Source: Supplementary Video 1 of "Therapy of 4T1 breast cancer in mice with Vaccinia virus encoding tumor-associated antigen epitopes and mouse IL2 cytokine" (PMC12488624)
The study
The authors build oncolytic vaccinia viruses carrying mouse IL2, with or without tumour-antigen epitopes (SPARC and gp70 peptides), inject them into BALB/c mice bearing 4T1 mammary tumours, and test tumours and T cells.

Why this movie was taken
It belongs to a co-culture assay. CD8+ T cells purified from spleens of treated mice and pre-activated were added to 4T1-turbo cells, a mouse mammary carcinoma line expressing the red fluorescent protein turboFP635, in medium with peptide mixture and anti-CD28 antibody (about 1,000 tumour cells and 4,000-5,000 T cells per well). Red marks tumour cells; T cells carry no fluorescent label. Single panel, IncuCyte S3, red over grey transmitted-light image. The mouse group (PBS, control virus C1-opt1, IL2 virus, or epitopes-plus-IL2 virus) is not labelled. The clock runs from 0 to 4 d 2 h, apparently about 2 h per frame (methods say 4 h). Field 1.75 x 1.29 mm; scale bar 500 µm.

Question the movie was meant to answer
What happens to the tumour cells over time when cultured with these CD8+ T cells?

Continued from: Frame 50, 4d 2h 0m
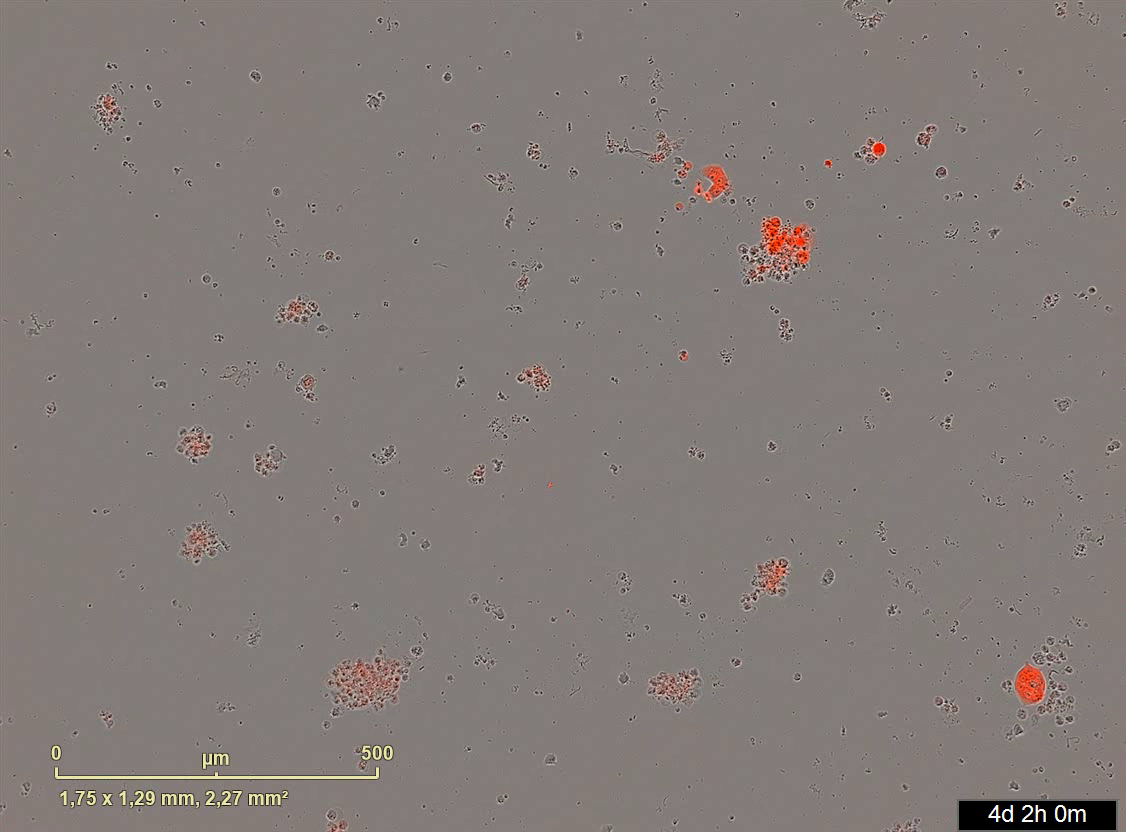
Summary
4T1 cells live by adhesion and division: they spread, pull on neighbours through actomyosin tension, close gaps by creeping, and some clones grow. CD8+ T cells were added to kill them, by perforin, granzymes or Fas as known from other work. Some tumour cells were already rounded or fragmented at time zero. Over the first day loose cells lost turboFP635, probably through membrane rupture, while islands tore, retracted and respread, and total labelled area stayed within about 10% of its start. It then fell to about 77% at 1 d 12 h and 60% at 2 d. The biggest island broke up at 1 d 14 h, briefly respread at 1 d 16 h, and was a granular, weakly labelled remnant by 2 d. From 2 d to about 3 d 10 h the decline was slow, because a right-edge colony grew from a compact body, seen as two cells by 4 h, to a sheet of many cells. The upper island kept respreading until a hole at 2 d 14 h went unrepaired. After 3 d 10 h the left-hand island, upper island and right-edge colony broke up almost together. By 4 d 2 h about 30% of the labelled area remained, partly in uncleared remnants.

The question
Most tumour cells round up, fragment and lose turboFP635 over four days, a net loss despite local proliferation. The movie shows this clearly: compare 0 h, 1 d 2 h, 2 d, 3 d 10 h and 4 d 2 h, plus the collapse at 1 d 14 h. It only partly answers whether CD8+ T cells cause it. Patchy, asynchronous loss fits cell-by-cell killing, and growing colonies argue that the medium was not simply toxic from the start. But T cells are unlabelled, and some damage precedes imaging. The nearest thing to an attack is a lymphocyte-shaped body on the right-edge colony's flank at 1 d 16 h, followed by an extruded pair there at 1 d 18 h and, by 1 d 22 h, a sphere that had lost most of its label. The movie includes no T-cell-free or other-group control, so culture stress, cytokines or ageing medium remain possible, especially for the late breakup. One field cannot show an effect of virus, IL2 or epitopes. Some survivors remain labelled at the end.

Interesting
1. The right-edge colony proliferated among dying neighbours: two nuclei at 8 h, about four at 14 h, many by 1 d 12 h. Its area rose about tenfold to 10,700 µm² by 3 d 4 h and its label about eightfold by 3 d 10 h, doubling roughly every 19 h over the first 36 h; a third of the peak label survived to the end. It may have escaped contact, or been less recognisable to T cells, until late. High confidence in the growth, low in the cause. Test: nuclear label, dye-labelled T cells, MHC I staining of survivors, T-cell-free wells.

2. Islands repeatedly retracted and recovered before failing. In the biggest island's break-up cohesion went first: label fell only about 10% as the sheet came apart, then by three-quarters over the next 10 h. In other solid-tumour cultures, single T-cell hits are often sublethal and repaired, and several close in time add up to death [PMC8410835]; reversible retraction could be such damage, or tension alone. Moderate confidence in the pattern, low in the cause. Test: calcium or caspase reporter, E-cadherin imaging, myosin inhibition, minute-scale intervals.

3. Unlabelled round bodies ring failing groups. Around the right-edge colony many appear to be shed balls that lost turboFP635 between 3 d 14 h and 3 d 22 h, so such rings cannot be read as T-cell clusters; some may still be T cells. Heaps keep faint label for days. High confidence in the persistence, moderate in this origin. Test: dye-labelled T cells, membrane-impermeant DNA dye, and added macrophages to see whether heaps are cleared.

